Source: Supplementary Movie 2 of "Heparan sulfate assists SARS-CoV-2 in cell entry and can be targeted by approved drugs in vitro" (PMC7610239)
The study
The authors study how SARS-CoV and SARS-CoV-2 Spike-bearing particles enter cultured human cells, and test approved drugs that came out of a screen on endocytosis. Here they ask what some of these drugs do to the actin cytoskeleton.

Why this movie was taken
It is the treated half of a pair; the same cell was filmed untreated in Movie 1. A U2OS (human osteosarcoma) cell stably expresses Tractin-EGFP, a label for actin filaments, shown in greyscale (brighter means more label). The cell was given Sunitinib, a receptor tyrosine kinase inhibitor used in cancer therapy, at 5 µM and imaged after 15 min of treatment. Live confocal imaging, single panel, 60 frames about 10 s apart; the printed clock runs from 0 to 590 s and counts from the start of the recording. Scale bar 5 µm.

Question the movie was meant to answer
Does the actin network of a cell exposed to Sunitinib change over about ten minutes, and if so, how and where in the cell?

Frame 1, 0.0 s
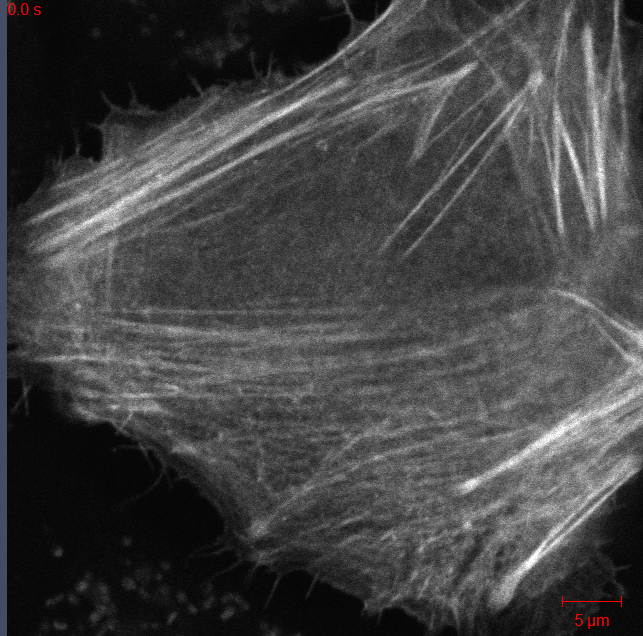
This U2OS cell holds its spread shape with an actin network under tension, which Tractin-EGFP reports by binding filaments. Stress fibres are bundles of actin crosslinked by α-actinin and pulled on by myosin II. In U2OS cells the thick ones end at focal adhesions, while thinner curved bundles, the transverse arcs, carry myosin II but are not themselves fixed to the substrate (PMC4714978). Receptor tyrosine kinases feed into this balance through Src, Rac and Rho signalling. Sunitinib blocks several of these receptors and also binds the endocytic kinases AAK1 and GAK (PMC11285224), so it could reach actin and uptake by more than one route.

After about 15 min in drug, the cell is still spread and well bundled. Thick parallel fibres run along one flank toward a tapered pole, straight fibres fan from a few foci, and a stout bundle on the opposite side ends bluntly inside the cell, probably at an adhesion. The half of the cell facing the flank is filled with long, gently curved strands that look like transverse arcs, crossed by short filaments. The sparse central zone probably lies beneath the nucleus. The margin carries many filopodia or retraction fibres between inward-curved stretches, with no broad lamellipodium. The same cell filmed before the drug has the same main bundles but a smoother margin and few crossing filaments, so thin actin structures have already increased while the load-bearing fibres have not gone.

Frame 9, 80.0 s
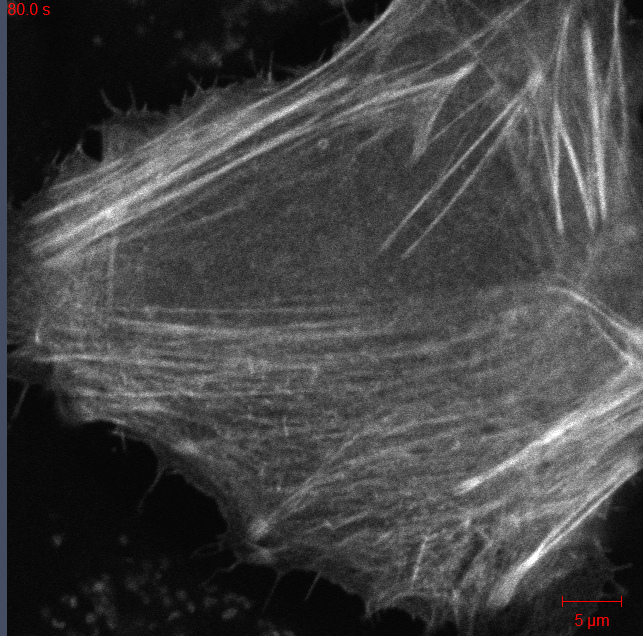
The cell keeps its adhesion-anchored bundles in place while the arcs between them begin to slide inward. The flank fibres, the fanned fibres and the tip of the blunt-ended bundle hold position through these 80 s, so their anchors have not let go. The long curved strands behave differently: together they shift about 0.2-0.3 µm toward the sparse central zone, and the transverse strand near the tapered pole moves in the same inward sense. Coordinated sliding past stationary fibres is how transverse arcs behave in other U2OS cells, where myosin II contraction draws them centripetally (PMC4714978); myosin is not labelled here.

Short filaments crossing the arcs appear and vanish, and near the margin below the blunt-ended bundle one straight filament grows to several micrometres and stands out by 80 s. They could be cortical bundles or filopodia lying on the cell surface. Along the edge, thin projections shorten, bend or are replaced, and beside the flank a marginal gap becomes bridged by a thin strand. The margin barely advances or retracts. Nothing yet shows general loss of stress fibres in Sunitinib.

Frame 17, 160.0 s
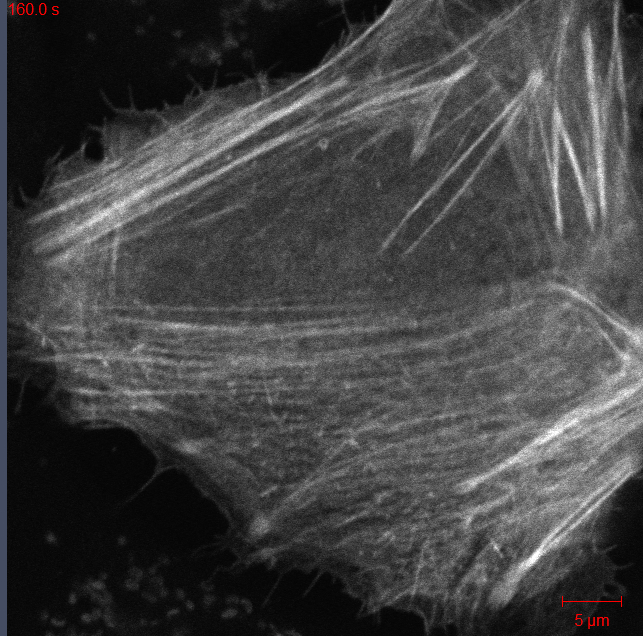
The cell's arc network keeps flowing inward past anchors that hold. The curved strands move another 0.2-0.3 µm toward the sparse zone at the same slow pace, without breaking up, so this is steady transport and probably reflects myosin II contraction of arcs that have no firm grip on the substrate. The fanned fibres and the middle of the flank bundle keep their shape and brightness. The outer ends of the flank fibres at the tapered pole are dimmer than at the start, by roughly an eighth, and the extreme tip of the blunt-ended bundle is also a little fainter. Early actin loss near adhesions would fit, though a slight lift of the pole out of focus could contribute.

Several short crossing filaments have gone and others have formed elsewhere. One short bar near the margin beside the blunt-ended bundle appears partway through the interval and persists, so some of these structures outlast a single frame. The marginal gap beside the flank, already bridged, narrows as the actin-rich edge grows around it, showing that local protrusion still works in Sunitinib.

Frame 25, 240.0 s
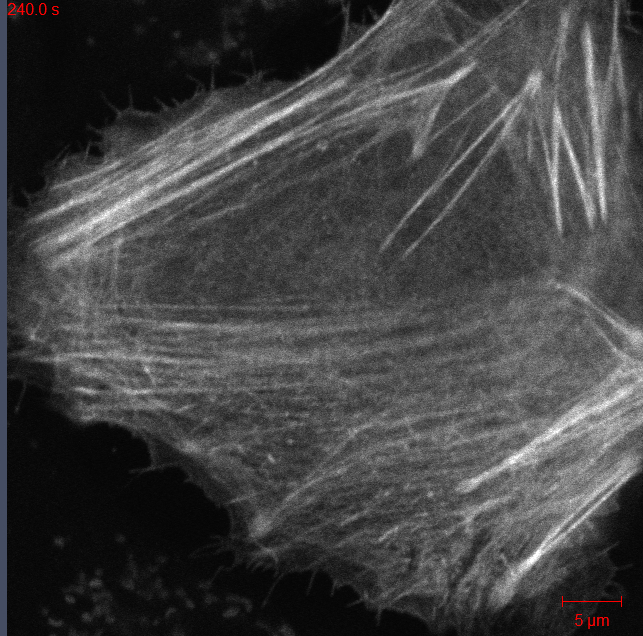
The cell's crossing filaments become sparse while its arcs go on sliding toward the central zone. Short filaments across the arc field fall to the fewest seen so far from about 190 to 240 s, and the bar beside the blunt-ended bundle fades. The arcs meanwhile add roughly another 0.2-0.3 µm, so their transport does not depend on how many crossing filaments are present. The curved fibre near its junction with the opposite bundle keeps about the same contrast, and its inner part moves inward with the arcs.

The blunt-ended bundle dims slightly along its shaft, yet the thick region behind its tip keeps its brightness and place. Its adhesion has therefore probably not slid; filament loss or looser bundling along the shaft is more likely, although a slight focus shift could explain part of it.

At the edge, the marginal gap shrinks to a small hole under a bridging spike without closing. On the concave margin between the tapered pole and the next corner, the long thin projection is replaced by a shorter one. The spread area hardly changes. These selective changes do not amount to stress-fibre collapse.

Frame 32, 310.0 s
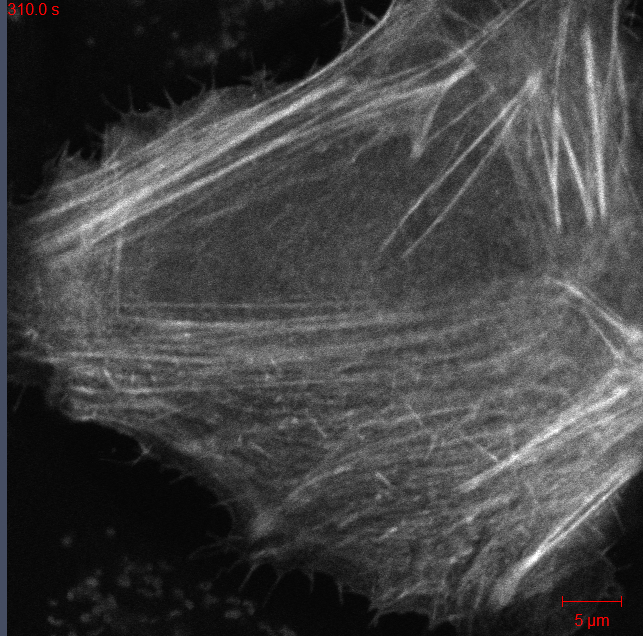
The cell forms a fresh set of short crossing filaments on a background of steady arc flow. From about 260-280 s, straight filaments appear across the grain of the arcs, mostly between the middle of the arc field and the blunt-ended bundle, and their number roughly triples from its low at about 220-230 s. Several lengthen and are still visible at 310 s. It resembles the level at the start of the recording, so this is renewal after a lull and not a first appearance. Local polymerization, as cortical bundles or surface filopodia, is the likeliest cause, although structures tilting into the confocal plane could look the same.

The arcs, the transverse strand and the inner part of the curved fibre all slide a further 0.2-0.3 µm toward the sparse zone. The curved fibre brightens briefly at about 280-290 s, then returns to its earlier level. The blunt-ended bundle stays anchored at its tip while its shaft dims a little more, and the outer ends of the flank fibres at the tapered pole continue to fade.

On the concave margin a thin flap withdraws and leaves a short branched projection, and the bridge across the marginal gap breaks, so the gap opens outward again.

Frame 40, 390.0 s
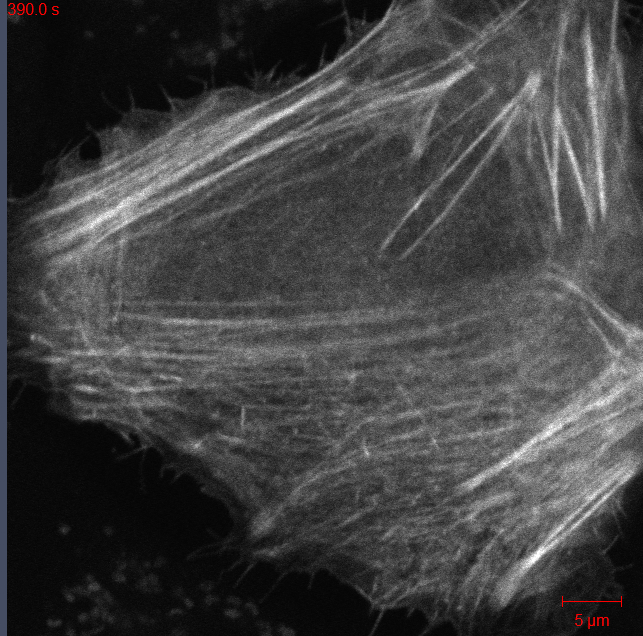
The cell now replaces part of its crossing filament set while the arcs keep flowing inward. The straight filament that met the blunt-ended bundle fades by about 340-350 s, and the short bar to one side of it by about 370-380 s. One oblique filament between the arcs becomes longer around 360 s, then is visible only as shorter pieces. New ones appear meanwhile: an upright bar nearer the tapered pole from about 340 s, which lengthens and remains at 390 s, and a short bright filament on the pole side of the blunt-ended bundle from about 350-360 s. Lifetimes therefore run from tens of seconds upward. Depolymerization, severing or tilting out of the confocal plane could each end the signal, and this label cannot separate them.

The arcs, the transverse strand and the curved fibre's inner end slide another 0.2-0.3 µm toward the sparse zone. A strand again arches over the marginal gap beside the flank, enclosing a larger hole than the small one left at 240 s. The tapered pole begins to draw back, and its flank-fibre ends stay dimmer than at the start. Mid-flank and fanned fibres show no general loss.

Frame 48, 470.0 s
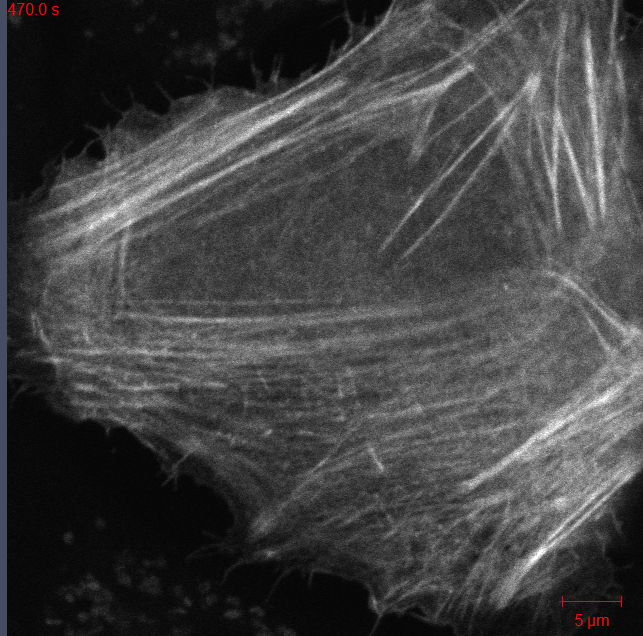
The cell carries its transverse actin strand further inward beside the sparse central zone. This strand, which links the flank fibres to the arc field near the tapered pole, has been distinct since the start and has travelled about 1.1 µm since then. From about 400-440 s it stands out more because the actin just behind it dims and separates into finer parallel strands. Myosin II pulling on an unanchored arc would account for the steady slide.

The short crossing filament on the pole side of the blunt-ended bundle brightens by 420 s, reaches roughly 2 µm by 440-450 s and persists. It moves about 1 µm outward, toward the margin, while the arcs under or around it move the opposite way. It is therefore probably not tied to the arc layer and may be a filopodium lying on the cell surface. The upright bar lasts until about 450 s, then largely fades, as do finer crossing filaments nearby.

The concave-margin spikes are replaced and the marginal gap stays bridged but open. The tapered pole retreats, and the flank-fibre ends there have lost over a third of their initial contrast, suggesting actin loss at those adhesions or lifting from the focal plane.

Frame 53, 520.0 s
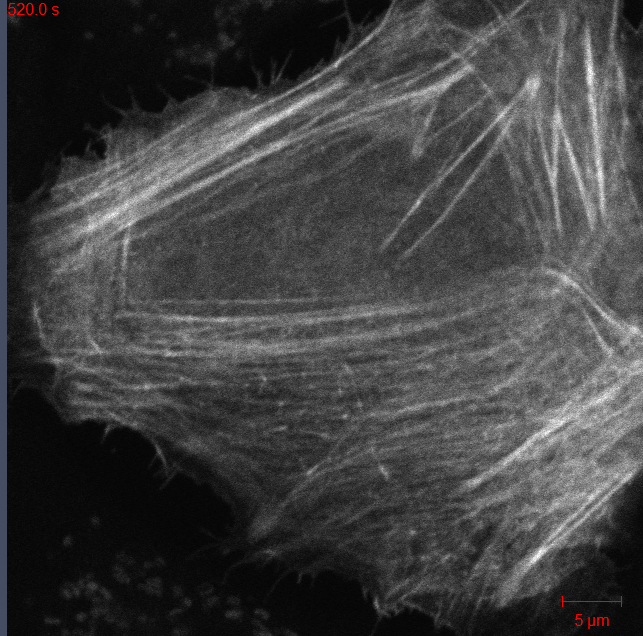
The cell loses many of its short crossing filaments again while its arcs continue inward. Crossing filaments drop to a low comparable to that near 220 s. The long, gently curved arc between the oblique corner fibre and the opposite bundle was already present and keeps sliding inward; by 500-520 s its far extension is easier to follow, so it reads as one nearly continuous strand. Crosslinking and myosin II pulling could be aligning its segments. The transverse strand beside the sparse zone also persists.

The filament beside the blunt-ended bundle loses its inner part by 520 s while its outer part remains, so its visible centre has moved about another 1 µm outward since 470 s, still against the arc flow. A surface protrusion sliding or tilting would explain this better than severing in place.

The tapered pole withdraws further, and the outer ends of the flank fibres fall to roughly half their initial contrast, with a steep drop since 470 s. The corner focus where the oblique fibre ends also dims without sliding appreciably. The blunt-ended bundle keeps its tip, but its shaft is weaker and has swung slightly inward. Mid-flank and fanned fibres remain strong, so actin loss is local in Sunitinib.

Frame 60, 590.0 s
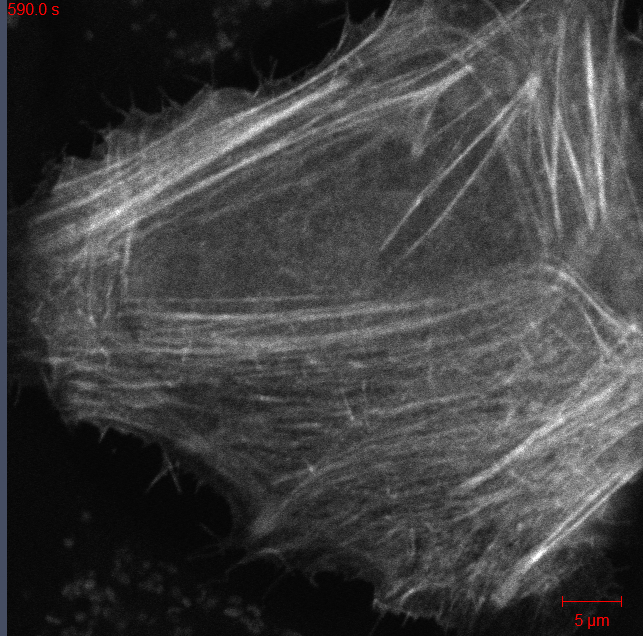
The cell starts another round of short crossing filaments while its tapered pole contracts. By 560 s two upright filaments stand side by side at the inner end of the long curved arc, and another appears nearer the margin; all three are still visible at 590 s. The filament beside the blunt-ended bundle extends outward again by 540-560 s, then fades and is nearly gone by 590 s, having lasted almost four minutes. Short bright, wavy filaments also fill the tapered pole from about 550 s as its edge pulls back. Repeated local polymerization could drive this, as filopodia or as cortex buckling in the retracting pole.

The long arc loses its clear link to the oblique corner fibre, while several fine strands beside the transverse strand become clearer. The arcs have now slid about 0.8-1.9 µm toward the sparse zone, faster nearer the middle of the cell than near the pole. Concave-margin spikes lengthen and cross, and a thin actin-containing sheet fills most of the marginal gap.

Over these ten minutes in Sunitinib, the fanned fibres and the middle of the flank bundle persist, but the flank ends, the corner focus and the blunt bundle's shaft fade by about 40-50%, and the cell loses about 3% of its spread area.

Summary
The cell stays spread by balancing adhesion-anchored bundles against a moving arc network and a fast-changing set of thin actin structures. From 0 to 590 s the fanned fibres and the middle of the flank bundle keep place and brightness. The curved arcs facing them slide steadily toward the sparse zone, by 0.8-1.9 µm (about 0.08-0.2 µm/min). The transverse strand near the tapered pole is present from the start and moves in by about 1.4 µm.

Short crossing filaments are renewed throughout, with lulls at about 190-250 s and 470-520 s and rises at about 270-320 s and 540-590 s. One lasts almost four minutes and moves 2-2.5 µm outward, against the arcs.

Actin is lost locally. The flank ends at the tapered pole and the shaft of the blunt-ended bundle lose about half their contrast, and the corner focus of the oblique fibre about 40%, while whole-field signal falls only 4%. The pole withdraws by 1-2 µm, mostly after about 350 s, and spread area falls about 3%. The blunt bundle's tip does not slide; its shaft swings inward by about 0.7 µm.

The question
Yes, the network changes: arcs slide in the half facing the flank, thin filaments turn over across that half and at the margin, and actin is lost at the tapered pole and the bundle ends. There is no general stress-fibre collapse.

Movie 1, the same cell before the drug, makes the comparison possible. It shows about 1-2 crossing filaments per frame against about 8 here, 5 margin spikes against 12, arcs sliding at 1 nm/s or less against 1.4-3.5 nm/s, flank ends that do not fade and an area that grows by about 1%. This agrees with the authors' caption that Sunitinib increases actin assembly and new filopodia on the cell surface. The higher spike and filament levels were already present at 0 s, whereas the pole's withdrawal develops during the recording. Still, it is one cell, imaged in sequence with different brightness and perhaps a slightly different plane. A vehicle control and more cells are needed to assign these changes to the drug.

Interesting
1. Arcs slide inward past stationary fanned fibres, two to three times faster than before the drug. I am sure of the movement and fairly sure of the difference in this cell. Myosin II-driven centripetal flow is the known behaviour of U2OS arcs (PMC4714978), but myosin is not labelled. A myosin II marker, blebbistatin and a vehicle control would test it.

2. The short crossing filaments are probably filopodia on the cell surface: they are straight, turn over in tens of seconds to minutes, and at least one moves against the arc flow. Actin near stalled uptake sites remains possible because Sunitinib binds AAK1 and GAK (PMC11285224). Z-stacks with a membrane marker, or TIRF with clathrin, would decide.

3. Actin fades at bundle ends while mid-bundle actin persists. Adhesion weakening would fit the pole's retreat, but the pole may also be lifting from the focal plane. In other U2OS work AMPK signalling through VASP controls actin assembly at adhesions (PMC4714978), and Sunitinib inhibits AMPK in other cells (PMC6668422); a link here is a guess. Paxillin imaging, Z-stacks and VASP phosphorylation would test it.

